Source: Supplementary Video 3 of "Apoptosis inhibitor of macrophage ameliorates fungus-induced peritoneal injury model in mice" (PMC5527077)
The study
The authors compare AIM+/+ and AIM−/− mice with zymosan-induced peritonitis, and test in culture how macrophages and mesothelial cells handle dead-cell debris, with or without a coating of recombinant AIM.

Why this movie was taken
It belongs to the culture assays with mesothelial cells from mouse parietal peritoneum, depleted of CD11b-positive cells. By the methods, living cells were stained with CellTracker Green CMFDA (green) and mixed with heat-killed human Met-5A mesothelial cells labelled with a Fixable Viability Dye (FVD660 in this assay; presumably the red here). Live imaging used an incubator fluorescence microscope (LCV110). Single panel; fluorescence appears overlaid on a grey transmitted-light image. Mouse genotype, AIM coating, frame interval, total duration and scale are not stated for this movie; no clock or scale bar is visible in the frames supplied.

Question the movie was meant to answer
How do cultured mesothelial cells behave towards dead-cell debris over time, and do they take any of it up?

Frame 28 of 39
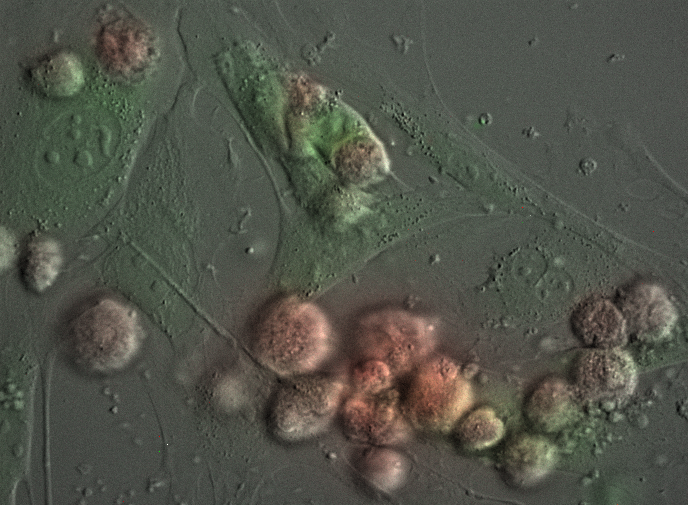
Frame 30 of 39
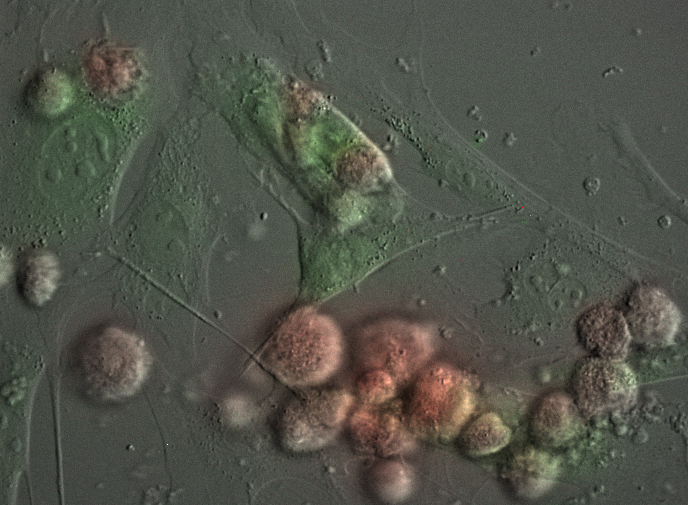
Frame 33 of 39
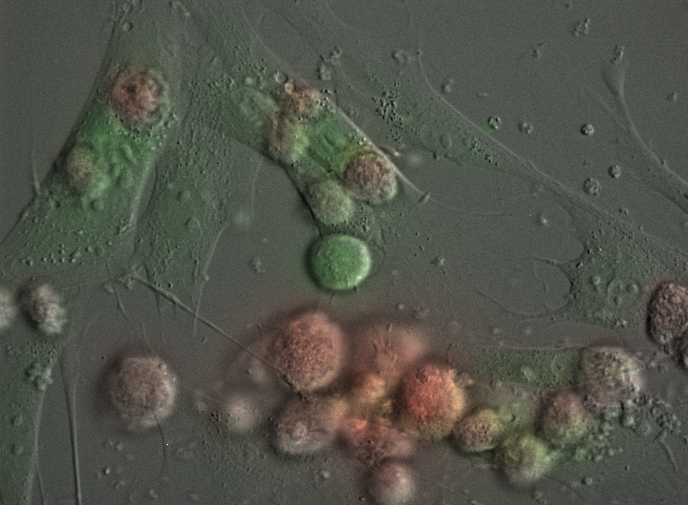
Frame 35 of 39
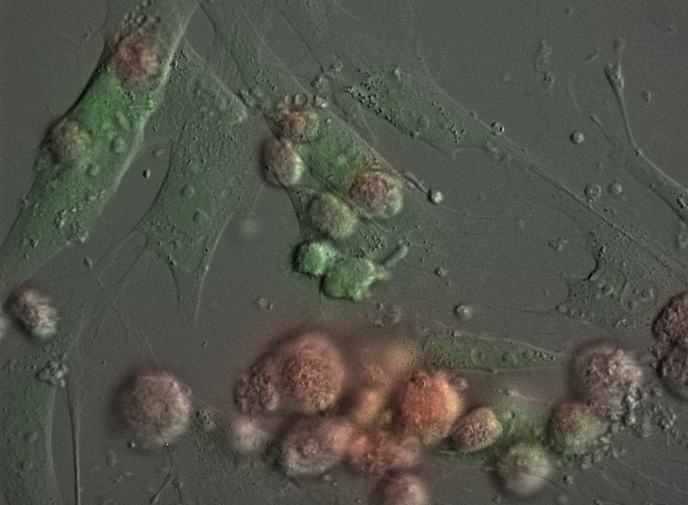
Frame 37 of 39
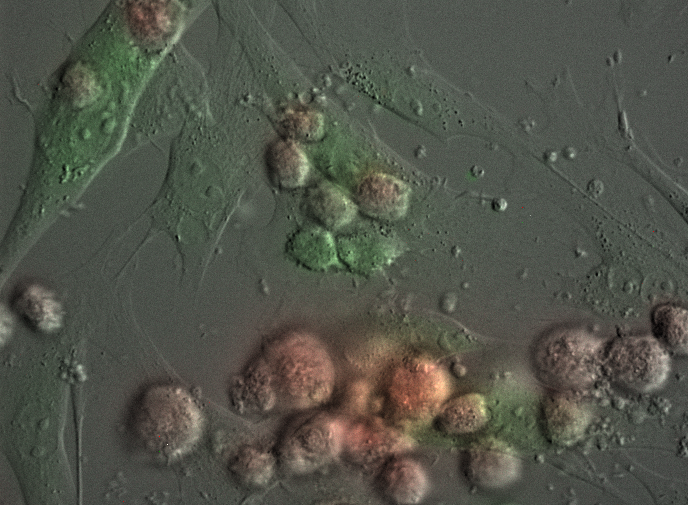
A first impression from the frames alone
One whole killed body loses its outline as living cytoplasm arrives, a possible uptake or break-up the notes missed. Seen: this body is large and discrete through about frame 29. It then blurs stepwise (30-34) and is no longer recognisable as a sphere by 35-39. In its place is diffuse dye signal mixed with CMFDA-positive granular cytoplasm. A living cell slides in from the right during frames 33-37. Neighbouring bodies on both sides stay sharp, so a whole-field focus shift is a poor explanation. Inference: the body was lifted out of focus by a cell crawling beneath it, broke up, detached, or was covered or engulfed. Blurring begins before the cell clearly arrives, which favours lifting or structural loss. The notes said the lower cluster largely persists, which is not true for this body.

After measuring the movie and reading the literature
Killed cell blurs from view, probably not eaten
A killed cell seems to dissolve as a living cell slides in, but the same body looked just as hazy at the start of the movie and then became a sharp sphere, so it has more likely left the focal plane than broken up or been eaten; what moved it was not measured.

What cannot be tested comes first: there is no z-stack or membrane marker, and the movie ends before the body could reappear. Its height, and what moved it, are inferred.

What is seen: one killed body loses its outline. From frame 27 to 35 its texture halves and the slope of its upper dye edge drops from about 2.2 to 1.1, while the orange neighbour and the substrate stay sharp. The left neighbour's edge also softens and the inner body blurs too, so 'neighbours stay sharp' is only partly true.

The strongest argument against break-up lies earlier. In frames 1-3 this same body is equally hazy, with sharp green-yellow cytoplasm at its site; by frames 5-12 it is an intact sphere. Other edges were somewhat softer then, so focus may have contributed. A pale body in the top group likewise loses its outline over frames 24-32 and is whole again by 33-36, judged by eye because the texture number did not register it. Both filmed recoveries (2 of 2) therefore ended in an intact body. Haze here does not show dissolution. It is not a rule of contact, however: 3 of 5 bodies I inspected next to living cytoplasm kept a recognisable outline, and these five were chosen, not sampled.

By frames 34-39 the living cell's granules and nucleus are sharp where the red is diffuse. I conclude that the body left the focal plane and was displaced inward, at about 78%. That a cell crawling beneath pushed it is only about 50%: blur begins some three frames before clear green signal, and bodies in the cluster close in at the same time.

Several measurements went against me. Defocus in place reproduces the central dimming but predicts more red outside, where less was measured. A richer fit did not identify blur or dye content. Green and texture are inversely related late (-0.68 in frames 27-39) but not over the whole movie (-0.15). Red at the site falls 18%, and the flat cluster total cannot settle loss because bodies move through the box.

Engulfment is not shown and not excluded. No cup or compact red body appears in the green cell; the M2a movie, in which red material travels compactly with the cell, is another cell type. The source paper uses this movie only to say that mesothelial cells engulf debris; Figures 6 and 7 do not show this event. The remaining lesson is a caution: in a single plane, a vanishing outline under an arriving cell should not be counted as uptake.

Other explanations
The first two divide the 78% above.
1. Living cell lifts the body from beneath: about 50%. For and against as above.
2. Body rolls or tilts up as the cluster compacts and the cell fills the gap: about 28%. For: blur precedes green; left and right bodies close in; inner body blurs too. Against: the first episode also pairs haze with cytoplasm.
3. Cytoplasm lies over the body and obscures it without uptake: about 8%. For: the pale body looks covered in frames 24-32 and re-emerges. Against: blur starts before clear green.
4. Break-up or dye loss: about 7%. For: site red falls 18% and outer red drops. Against: no fragments seen leaving; the same haze earlier was followed by an intact body; cluster red is flat (weak).
5. Engulfment: about 5%. For: green-red overlap in 37-39; the paper reports mesothelial uptake. Against: no cup or compact red body in the green cell; blur precedes arrival. The M2a contrast is another cell type, by eye. Not excluded, as there is no z data and the movie ends.
6. Whole-field focus shift for the late event: about 1%. Floating off: about 1%, haze remains.

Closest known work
PMC5527077 (source, opened by keyword; Figures 6 and 7 opened) is nearest: same cells and debris, reports uptake. Left over: one body's loss of outline without evidence of uptake.
PMC6962235 (opened by keyword): review; non-professional phagocytes take up necrotic cells slowly, detectable after 2.5 h. No lifting in the passages read.
PMC5158079 (opened by keyword): epithelial cells engulf extruded apoptotic cells lying above the monolayer. Similar position, different fate and cells.
PMC12110144 (abstract only): living spheroids push mesothelial cells away; opposite direction.
Searches on cells crawling beneath dead bodies gave no direct match; limited to abstracts of open papers.

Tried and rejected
Erfc edge fits of the target were unusable (radius at its bound); replaced by edge slope and texture. Template tracking is unreliable after about frame 33. Whole-cluster dye balance is only weak. The blur-shift-amplitude fit is not identifiable and is not used as support. Green against texture over the whole movie gave no relation. For the pale body, the texture measure stays near 6.2-6.8 while the outline is visibly lost, so that case rests on the eye. Hand-read positions were used there. Whole-field focus shift rejected for frames 27-39, not for frames 1-3.

